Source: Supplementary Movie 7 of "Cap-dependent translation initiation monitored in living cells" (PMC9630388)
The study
The authors tag translation initiation factors and use live-cell spectroscopy and single-particle tracking to follow how they diffuse and bind mRNA in cell lines and neurons.

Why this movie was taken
It images an initiation factor and one endogenous mRNA together in a neuron. The matching figure uses a thick dendritic process of a cultured cortical neuron from ARC P/+;PCP-GFP;v-Glut2Cre mice, after withdrawal of the sodium channel blocker TTX to trigger activity. Left panel, green: ARC mRNA carrying PP7 binding sites, labelled by PCP-GFP. Right panel, magenta: expressed Halo-eIF4E (cap-binding protein) with JF646 dye. The supplementary legend calls eIF4E green, but the frame labels say magenta. The figure recording is 5000 frames at 100 Hz; the printed clock runs from 00:00:00 to 00:33:16 without units, and how it relates to that rate is unclear. No scale bar is visible in the frames supplied.

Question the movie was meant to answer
Where are ARC mRNA and eIF4E in the dendrite, and how does each move over time?

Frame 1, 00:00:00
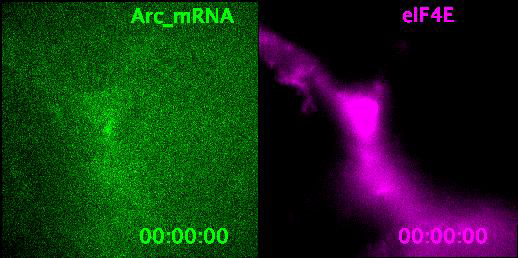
This is a thick dendritic process of a cultured cortical neuron, where activity can be converted into new protein close to synapses. ARC is an immediate early gene: activity induces its transcription, and in other work its mRNA is packaged into RNPs, carried into dendrites and translated locally. Translation normally begins when eIF4E binds the mRNA's 5′ cap and, with eIF4G and eIF4A, helps recruit the small ribosomal subunit. TTX withdrawal has released the network from silencing, and the movie asks where ARC mRNA and eIF4E lie and how each moves.

At the start, Halo-eIF4E fills the process and extends into a thinner branch bearing short protrusions, as expected for a largely soluble cytoplasmic factor. It is most intense in a wedge where the process meets the branch, with a smaller focus farther along the thick process. Greater cell thickness there could explain part of the wedge's signal, as could local enrichment.

PCP-GFP shows one short, elongated ARC signal near the wedge's narrow end, probably one or more mRNPs, above a haze likely to include unbound PCP-GFP. ARC mRNA thus lies within an eIF4E-rich region, but this overlap does not establish cap binding, and a single frame cannot reveal motion.

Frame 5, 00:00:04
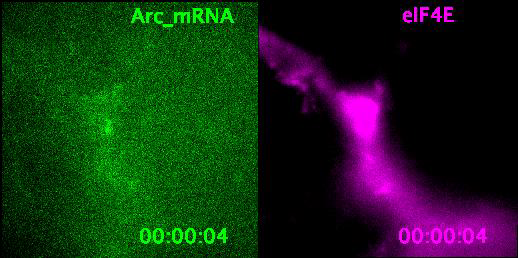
The ARC mRNP is holding its place while eIF4E keeps its pattern but already begins to lose signal. The main PCP-GFP signal remains near the narrow end of the eIF4E-rich wedge, a little more compact and upright but with almost no net displacement. That fits an mRNP that is tethered or confined, perhaps by cytoskeleton or a large RNP assembly, and jiggling locally; two time points cannot exclude an excursion and return. Dendritic mRNAs in other work often alternate long pauses with brief motor-driven runs (PMC10946522).

Fainter PCP-GFP patches now stand out at the wedge's upper spur and close to the smaller eIF4E focus along the thick process. Another, where the thinner branch leaves the wedge, was already there at the start. They may be dimmer ARC mRNPs or free coat protein in thicker cytoplasm, and are too weak to count as arrivals.

Halo-eIF4E keeps its wedge, foci and diffuse fill, but the thinner branch has dimmed by about a tenth and the thick process by about half as much, most simply as JF646 starts to bleach. A stable pattern does not mean immobile molecules: soluble eIF4E probably exchanges quickly, and the ensemble signal hides that movement.

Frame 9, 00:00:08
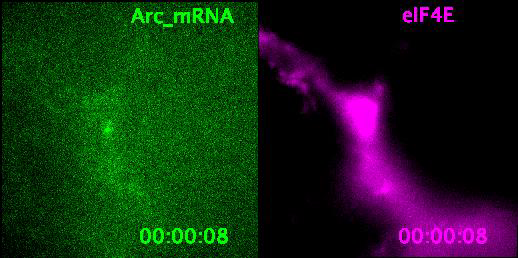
The ARC mRNP is still confined near the narrow end of the eIF4E-rich wedge. Its PCP-GFP signal has condensed from an upright streak into a compact, rounder spot, with a centre that has hardly shifted. Three sampled times at one site strengthen the case for tethering or crowding over free diffusion, and there is no sign of a directed run. The rounding could mean that the particle jiggled less during this exposure, that two nearby mRNPs now overlap or one has dimmed or left focus, or that the RNP turned or shifted in depth. It need not reflect compaction of the RNA itself.

The PCP-GFP patch by the wedge's upper spur has faded, so it was more likely free coat protein or a briefly focused particle than a resident mRNP. The patch at the base of the thinner branch persists, as does the haze near the smaller eIF4E focus; neither is resolved as a particle.

Halo-eIF4E keeps its overall distribution while dimming a little further. The wedge is displayed at its brightness limit, so any eIF4E gathering at the ARC spot could not be seen against it.

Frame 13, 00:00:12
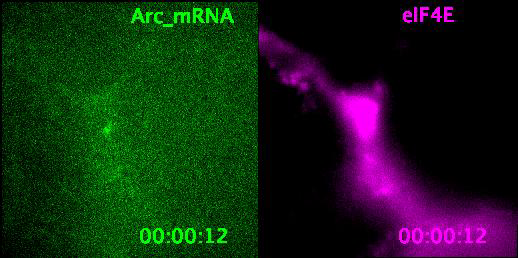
The ARC mRNP stays confined, and eIF4E around it fades without rearranging. The PCP-GFP spot is at the same site and still compact, with only a trace left of the signal that extended above it at the start. A second, dimmer mRNP just above the main one, flickering independently, would explain this as well as one particle turning or jiggling at a tether; no run has begun.

Halo-eIF4E shows a small focus in the thick process between the wedge and the older focus. It was already present in the first frame at similar contrast, so it is not a new assembly; it could be an eIF4E-rich granule or a slightly thicker spot. It lies clearly away from the ARC site and gives no evidence of recruitment to this mRNA.

Along the thinner branch, the eIF4E-filled protrusions look more beaded and the longest is fainter. If the clock counts frames recorded at 100 Hz, only a fraction of a second has passed, too little for filopodia or spines to remodel visibly, so a weakening and noisy signal is the likelier reason. The spur's PCP-GFP patch is now no stronger than background fluctuation.

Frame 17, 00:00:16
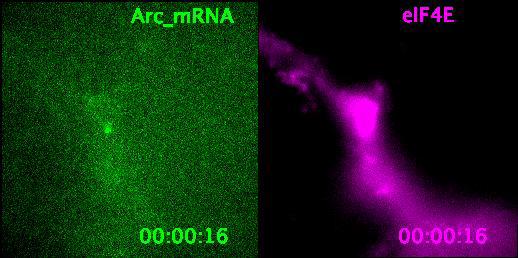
The ARC mRNP remains held at the wedge's narrow end. Its PCP-GFP signal is now a compact spot with almost no net shift, and the signal above it that made the first view look like a streak has nearly gone. The main spot itself is no dimmer, which favours a separate, weaker neighbour that flickers or slips out of focus over stepwise remodelling of one RNA. The fainter PCP-GFP haze traces the process on both sides of the spot, as expected for unbound coat protein filling its volume, and the patch at the base of the thinner branch is still there.

The eIF4E focus between wedge and older focus persists with little change since the start. In other cells, eIF4E accumulates in P-bodies, helped by its partner 4E-T (PMC5291280), so these foci could be repressive RNP granules, though a local thickening would look similar. Neither coincides with the ARC spot.

Halo-eIF4E in the thinner branch has lost about a quarter of its starting signal, against about an eighth in the nearby thick process. The longest protrusion is again visible as separate beads, so its earlier fading was probably signal fluctuation rather than retraction.

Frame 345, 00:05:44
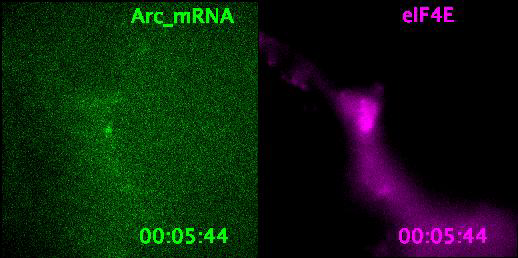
The ARC mRNP has stayed at the same site across a much longer stretch of the recording, which makes stable tethering or tight confinement more likely than a short pause. It wanders by less than about a third of its own width. In other work, about two thirds of Arc mRNPs in proximal dendrites made no run in a minute of imaging (PMC10946522), so such rest is common. A weaker PCP-GFP companion sits just over one spot width away, toward the wedge's broad end, and keeps that offset. Two neighbouring mRNPs at one anchor therefore explain the changing outline better than one particle turning. The real duration is uncertain because the clock has no units.

Halo-eIF4E has dimmed throughout, to about half its starting level in the process and a third in the branch, most simply through JF646 photobleaching rather than protein loss or export. With less saturation, the wedge resolves into a narrower core along one side. Aligned on the outline that both labels share, the ARC site falls on the lower part of this core. The core could be a thicker part of the process or an eIF4E-rich compartment, and the overlap still does not show cap binding.

Both smaller eIF4E foci persist, fading in step with the cytoplasm around them, so both are probably stable structures. The longest protrusion has dropped from view, which dimming alone could explain.

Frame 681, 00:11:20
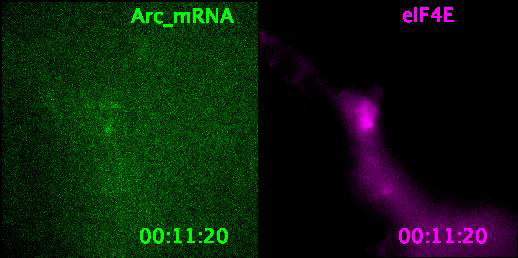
The ARC mRNP is still at its site in the lower part of the wedge, so its confinement outlasts another long stretch of recording. Its PCP-GFP signal is weaker by about a third since the previous view, and its companion has faded with it, without net travel along the process. The weakening probably reflects GFP bleaching or defocus rather than RNA decay, since the diffuse coat protein dims too. A tether or crowded compartment remains likelier than free diffusion, though brief excursions between sampled times cannot be excluded.

Halo-eIF4E has dimmed further, most visibly in the thin branch and its protrusions, as continued dye bleaching would predict. The wedge core now resolves into a brighter lower part and a weaker upper part, probably thickness or local enrichment unmasked by lower saturation rather than new assembly. Once the two labels are aligned on their shared outline, the ARC spot overlaps this brighter lower part to within about one spot width. That leaves open a shared RNP assembly, a common docking site, or simply a thick region holding both. Both smaller eIF4E foci along the process also hold their places, consistent with stable granules or thickenings without matching ARC accumulation.

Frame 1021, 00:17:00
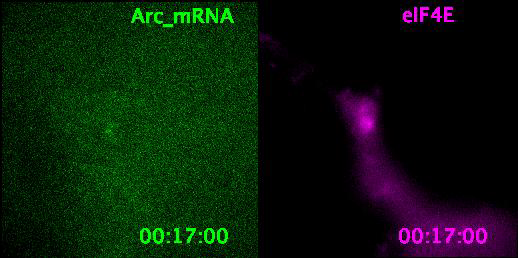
The ARC mRNP is still at its site in the lower part of the wedge. Its PCP-GFP signal flickers about twofold between sampled moments but does not drop out in this interval. The flicker carries over little from one sampled moment to the next, which fits few photons and fast jiggling better than a slow wobble in depth. The weaker companion is still at its fixed offset. Replacement of one mRNP by another cannot be excluded, but no travelling particle is seen. A brief PCP-GFP streak higher in the wedge at the previous time has gone, so it was probably a transient neighbour or noise.

Halo-eIF4E continues to dim along the branch and process. Its wedge core now peaks in a compact lower focus, with a weaker upper part, suggesting a discrete eIF4E-rich structure or thick spot. With the labels aligned, the ARC spot and its companion straddle this peak, but overlap alone does not show cap binding. The older focus farther along the process is dimmer yet still stands out from the cytoplasm beside it by about the same proportion, consistent with a stable structure that is bleaching.

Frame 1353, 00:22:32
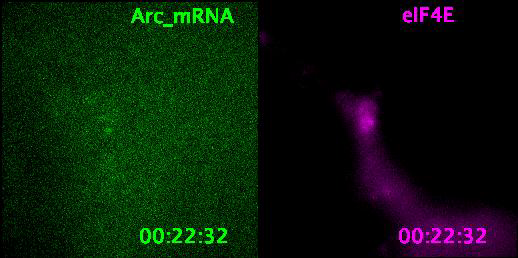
The ARC mRNP still occupies its site in the lower wedge, so its confinement has lasted through another long stretch of recording. Its PCP-GFP signal sank into the haze at a single sampled moment shortly before this one and was back at the same place at the next. Such an isolated drop fits flicker of a weak signal better than departure and re-docking, and no particle is seen travelling in or out. The spot's average brightness has also stopped falling, although the free coat protein filling the process has nearly faded. That could mean bound PCP-GFP is slowly renewed, or that part of this signal comes from something resistant to bleaching.

Halo-eIF4E has dimmed further, and the thin branch is now nearly dark, as continuing JF646 bleaching would predict. The lower wedge focus keeps its contrast, but its peak has moved slightly up toward the wedge's broad end, because its lower part has faded more than its upper part. The peak now lies between the main ARC spot and its companion, within the accuracy of aligning the two labels, so there is no clear shift of eIF4E toward either. The older focus along the process remains at its original place.

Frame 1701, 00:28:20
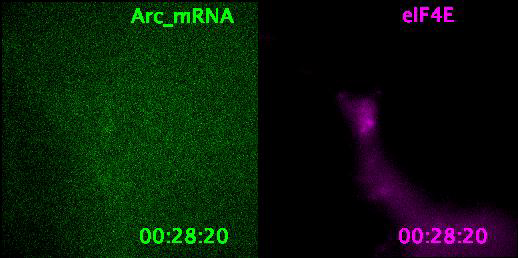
The ARC mRNP still occupies its site in the lower wedge. Its PCP-GFP signal is broad and weak at this moment after a compact spot just before, but it remains above the haze, and its average brightness is about the same as in the previous stretch. This is flicker in a faint signal, with no evidence of decay or departure, since no particle is seen moving away. The eIF4E focus stays sharp, so the process has not drifted out of focus. The weaker companion is still present on average, whereas the PCP-GFP patch at the base of the thinner branch no longer rises above background; bleaching or loss of that particle would look the same.

Halo-eIF4E keeps its distribution as the branch fades almost completely, consistent with continued JF646 bleaching. The wedge's lower focus keeps its contrast, now carried mainly by its upper part, and the older focus also remains in place. Both look like lasting thickenings or eIF4E-rich structures, but the closeness of the ARC spot to the wedge focus still cannot show whether its cap is bound.

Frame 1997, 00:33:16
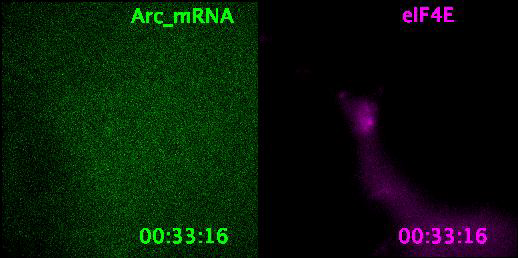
The ARC mRNP is still present at its old site by the wedge's lower eIF4E focus at the end of the recording. Its PCP-GFP signal is weak in this single view, but averaged over the closing moments it is about as bright as it has been since roughly the middle of the movie, and its position has not changed by more than a fraction of its width. A tether or crowded compartment probably confines the mRNP, with a weaker neighbour beside it, although exchange for another particle remains possible. The plateau in brightness argues against RNA decay, but leaves open a bleach-resistant contribution such as autofluorescent material.

Halo-eIF4E still fills the process while keeping its wedge and fainter foci farther along, which favours persistent thickenings or eIF4E-rich structures. The wedge's lower focus keeps its contrast as its immediate surroundings dim, but no larger redistribution is visible. Soluble eIF4E probably exchanges rapidly within this steady pattern, as single-molecule tracking could test. ARC mRNA thus appears locally confined close to a persistent eIF4E focus within a widespread supply, but this proximity shows neither cap binding nor active translation.

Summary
Activity induces ARC transcription, and in other work its mRNA is packaged into RNPs and carried into dendrites. There, eIF4E can bind the cap to start translation. Here, a PCP-GFP-labelled ARC particle sits in the wedge where the thick process meets a thinner branch, with a weaker companion just over one spot width away. Their changing brightness explains the streak-to-spot changes between 00:00:00 and 00:00:16. The main particle is detectable at nearly every sampled moment to 00:33:16. It roughly halves in brightness by about 00:12:00, then holds steady. It wanders by only a fraction of its width, and no directed run is visible. Halo-eIF4E fills the process and branch. It dims from the first frames, probably by JF646 bleaching, and leaves a persistent focus in the wedge and fainter ones along the process.

The clock gains one unit per movie frame, as it does in the paper's other movies, so it is almost certainly a frame counter. If all frames were kept at 100 Hz, the movie spans about 20 s, or about 50 s if the 5000 frames were subsampled. Confinement was therefore probably shown for seconds. In other work about two thirds of Arc mRNPs make no run within a minute (PMC10946522), so this rest is ordinary.

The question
The movie answers partly. Location is the clearer part: ARC mRNA lies in the lower wedge throughout, while eIF4E spreads through the process and is brightest in that wedge. Aligned on the outline both labels share, the ARC pair overlaps the eIF4E focus to within about one spot width. ARC motion is limited to jiggling at one site, consistent with tethering or crowding. The movement of eIF4E is not resolved: its dense label hides individual molecules, and the kymograph shows only a nearly steady band within a fading pool. Neither cap binding nor translation is shown. Single-molecule tracks would be needed, with checked channel alignment.

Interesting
First, the ARC spot and the wedge's eIF4E focus nearly coincide, and both outlast their immediate surroundings. They could be an ARC RNP holding eIF4E, a shared docking site, or a thick spot. A lysosome or other granule that glows or traps dye in both channels would also fit, especially as the PCP-GFP signal stops fading. Confidence in the overlap is moderate and in its meaning low. A volume marker, lysosome and 4E-T labels, and untagged and Halo-only controls would test this.

Second, the thin branch loses eIF4E signal sooner than the thick process: about a quarter against an eighth by 00:00:16, and two thirds against half by 00:05:44. The branch loses more even in absolute terms at first, so display cutoff alone is unlikely. The thick process may be resupplied from an unbleached reservoir, or the branch may be more strongly lit. Bleaching one region while watching the other would test it.

Third, the wedge's eIF4E focus changes internally: between about 00:13:00 and 00:20:00 its lower part fades more than its upper part, although the ARC spot stays put. This could be slow loss of one eIF4E-rich spot beside another, or uneven bleaching. Confidence is low with one cell. Many ARC sites compared with shuffled positions, and nascent-peptide imaging, would show whether such foci mark translation.

